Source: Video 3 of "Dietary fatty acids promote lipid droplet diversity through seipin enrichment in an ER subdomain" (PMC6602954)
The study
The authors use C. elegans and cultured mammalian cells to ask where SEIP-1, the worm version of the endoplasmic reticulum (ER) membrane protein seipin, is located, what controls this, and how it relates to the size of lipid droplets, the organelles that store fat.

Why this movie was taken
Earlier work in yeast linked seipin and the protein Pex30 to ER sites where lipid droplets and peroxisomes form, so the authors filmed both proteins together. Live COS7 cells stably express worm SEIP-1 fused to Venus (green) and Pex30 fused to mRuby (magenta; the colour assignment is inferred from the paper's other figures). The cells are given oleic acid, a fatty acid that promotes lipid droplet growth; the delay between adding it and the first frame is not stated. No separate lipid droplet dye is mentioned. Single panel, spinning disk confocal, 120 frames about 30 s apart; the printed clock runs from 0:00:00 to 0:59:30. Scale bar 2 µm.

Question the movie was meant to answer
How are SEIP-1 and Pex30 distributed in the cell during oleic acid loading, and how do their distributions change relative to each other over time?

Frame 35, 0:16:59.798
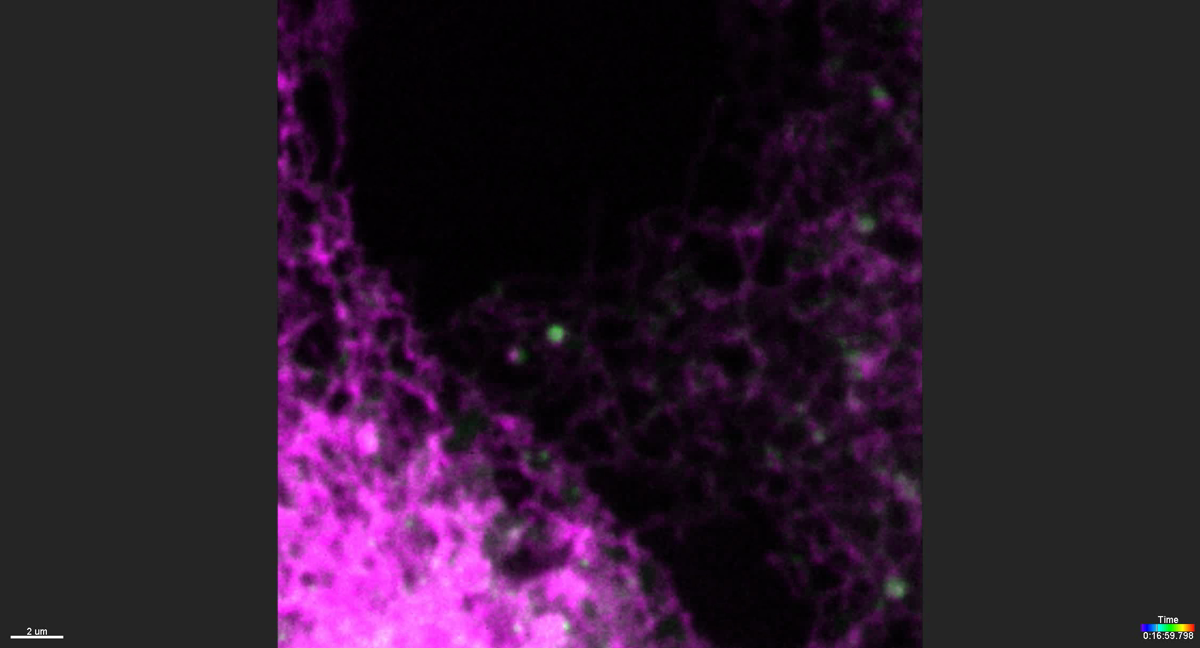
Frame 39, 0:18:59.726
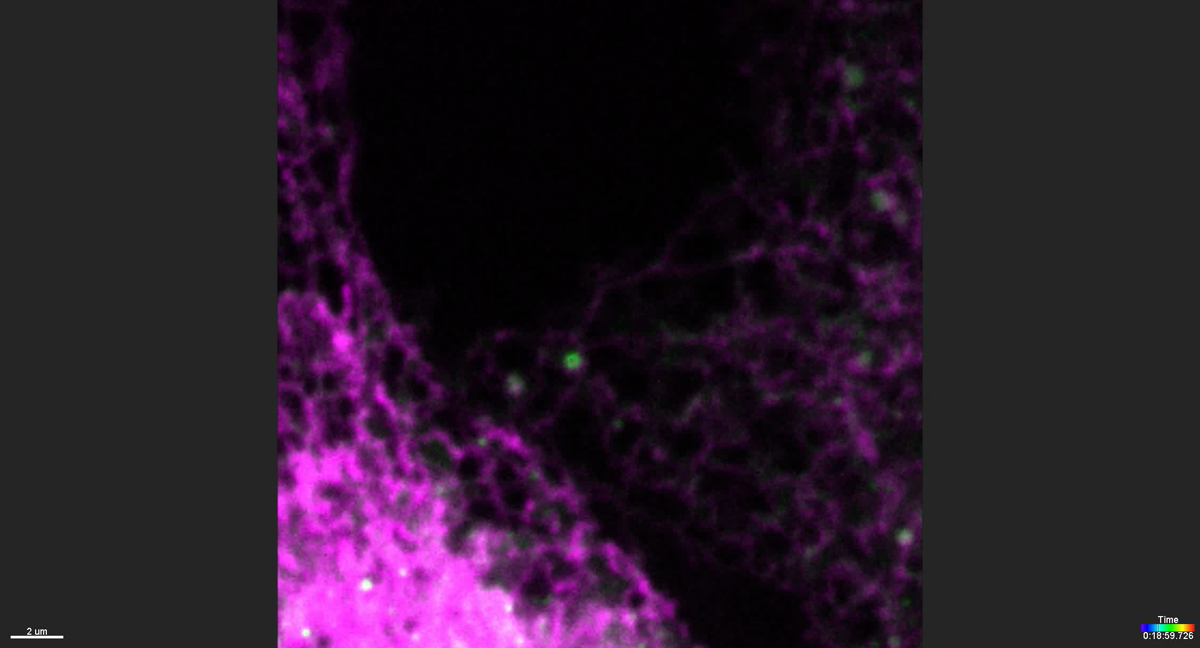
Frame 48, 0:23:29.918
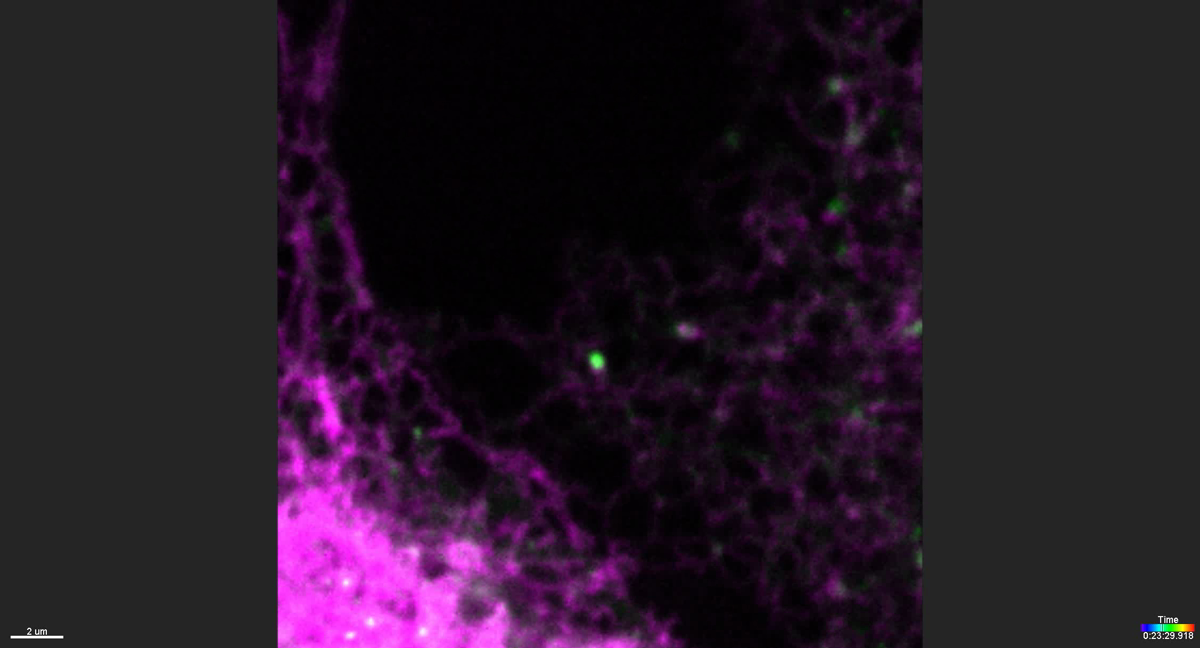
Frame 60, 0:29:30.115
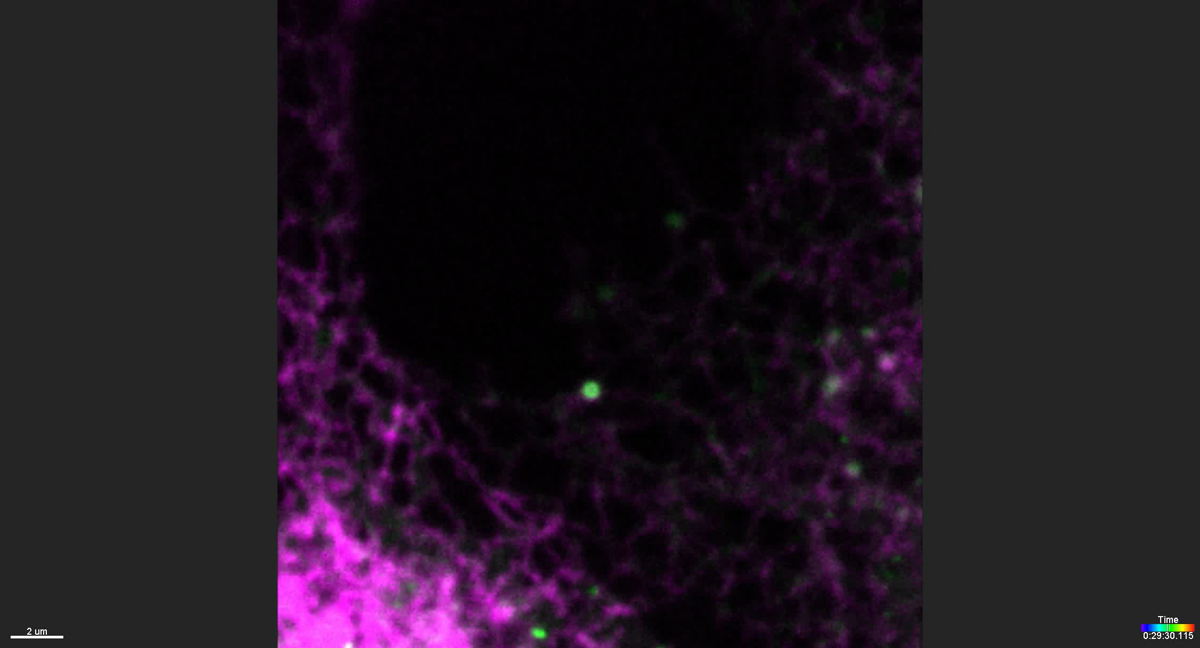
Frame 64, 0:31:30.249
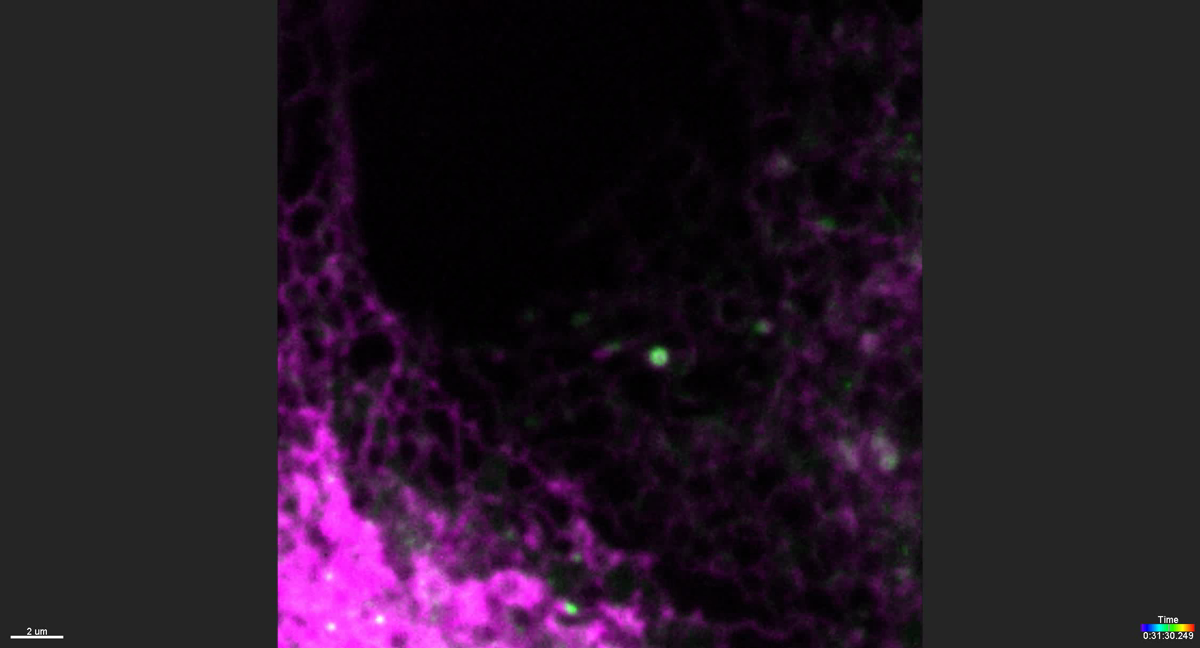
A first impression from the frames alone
One SEIP-1 focus turns into a slowly enlarging shell. The frames show a compact SEIP-1 punctum gain a recurring dim centre. From frame 60 its outer diameter rises from about 0.65 to 0.83 µm by the notes' measurements, and its SEIP-1 signal also rises. In other work seipin usually marks droplet contacts as small foci, so a whole shell of SEIP-1 is unusual. Inference: SEIP-1-rich ER wraps a growing lipid droplet, or overexpressed SEIP-1 coats it. The core is unmarked, so a multilamellar ER body or vesicle is also possible. One site only, and close to the resolution limit.

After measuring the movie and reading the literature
Seipin cage grows around a likely fat droplet
In a living cell fed oleic acid, one bright spot of the fat-droplet protein seipin slowly opens into a small growing ring, most likely the seipin "cage" around a lipid droplet that the paper itself marks with arrows in a supplementary figure.

No lipid dye was used in this movie, so the key test, whether the ring's core is fat, cannot be run on this object. Everything below about lipid is inference from related images.

Seipin sits in the ER and helps lipid droplets grow. The first reader saw the brightest SEIP-1 spot turn into an enlarging shell. For that 1 object the pixels agree. It starts compact (outer width 0.46 µm at frame 1) and widens to 0.62 µm by frames 49-60 and 0.78 µm by frames 101-120. A dim centre is occasional before frame 49 and present in 85-95% of frames after frame 60. SEIP-1 signal first drops from about 37,000 to 30,000, then climbs to 73,000. Nearby ER stays sharp, so focus drift is unlikely, and clipping would hide a hole rather than make one. The fitted blur does drift up by about a tenth. Of 2 other puncta I tracked, one at the left edge widens and shows a weak ring in 17 of 39 frames, with uncertain early identity; the other does not form a ring (1 of 28 frames). So this is not what every SEIP-1 punctum does.

The natural reading is a SEIP-1 cage around a growing droplet, about 92%. In Video 2, 2 of 2 rings examined enclose a dye-filled core and grow. In Video 1, one ring was measured in 3 of 5 frames. In fixed cells of this line, oleate gives SEIP-1 and Pex30 rings around stained droplets and vehicle gives puncta. Electron microscopy places tagged SEIP-1 on ER membrane beside droplets. Whether this shell is complete, lies in ER, or drives growth is untested.

It is not new. Supplementary Fig. 8c follows this very object with arrows and calls it a SEIP-1(+) cage; the text describes puncta becoming cages. A later paper repeats the cages in worm germline. What remains is a growth curve for one object. The hint that SEIP-1 keeps pace with droplet surface fails in Video 2: one ring's SEIP-1 stays flat while its core nearly doubles in width, and the other's falls late while it still widens. Pex30 cannot be read firmly either: its display ratio to SEIP-1 is flat late, so crosstalk is not excluded, although the ratio is lower (0.29-0.33) at frames 1-3.

Sizes need care: the movie and Supplementary Fig. 8c scale bars disagree about 1.6-fold for the same field. Relative growth is unaffected.

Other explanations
1. SEIP-1 on the droplet surface rather than in apposed ER: about 4%. Untested here; needs EM or super-resolution. The paper's APEX2 EM shows label on ER membrane, sometimes on only part of the circumference.
2. Multilamellar ER body or vesicle without lipid: about 3%. For: core unmarked, object unusually bright. Against: dye-filled cores in 2 of 2 Video 2 rings and in Supplementary Fig. 8b. Needs a lipid dye on this object.
3. Focus drift, saturation or display artefact: about 1%. Tested: ER sharpness steady; clipping works against a dip. No z-stack to settle it fully.
4. Overexpression helps the shell form: compatible with the best explanation and untested here. The text says the COS7 lines express SEIP-1 at low levels and that rings form in worms at endogenous-level expression.

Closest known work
Nearest: PMC6602954 itself (source; passages and figures opened): same object, same cage reading. Left as new: only a growth curve for this one object.
Nearest other: PMC9015696 (passages opened): SEIP-1 and human seipin in rings or cages around a subset of droplets in worm germline; different cells.
PMC5035145 (passages opened): endogenous seipin as mobile foci that meet nascent droplets, which then grow; foci rather than shells in the passages read.
PMC6063926 (passages opened): Pex30/MCTP2 ER domains where droplets form; no growing shell in the passages read.
PMC6063905 (abstract only): Pex30 and seipin cooperate in yeast. PMC8930772 (abstract only): "cage" there is the seipin oligomer, a molecular scale.

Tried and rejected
Backward tracking lost the object before frame 13; a forward track covers frames 1-12. The 12-13 link is a jump of about 3.5 µm judged by eye; the authors' arrows make the same link. Brightness tracking of a Video 1 ring switched to neighbours (not used); template matching worked in 3 of 5 frames. The a check green total for the upper Video 2 ring at frame 60 is not used because the ring exceeds the measuring window. The power spectrum did not settle which scale bar is right. Constant SEIP-1 density was tested on Video 2 and did not hold for either ring.

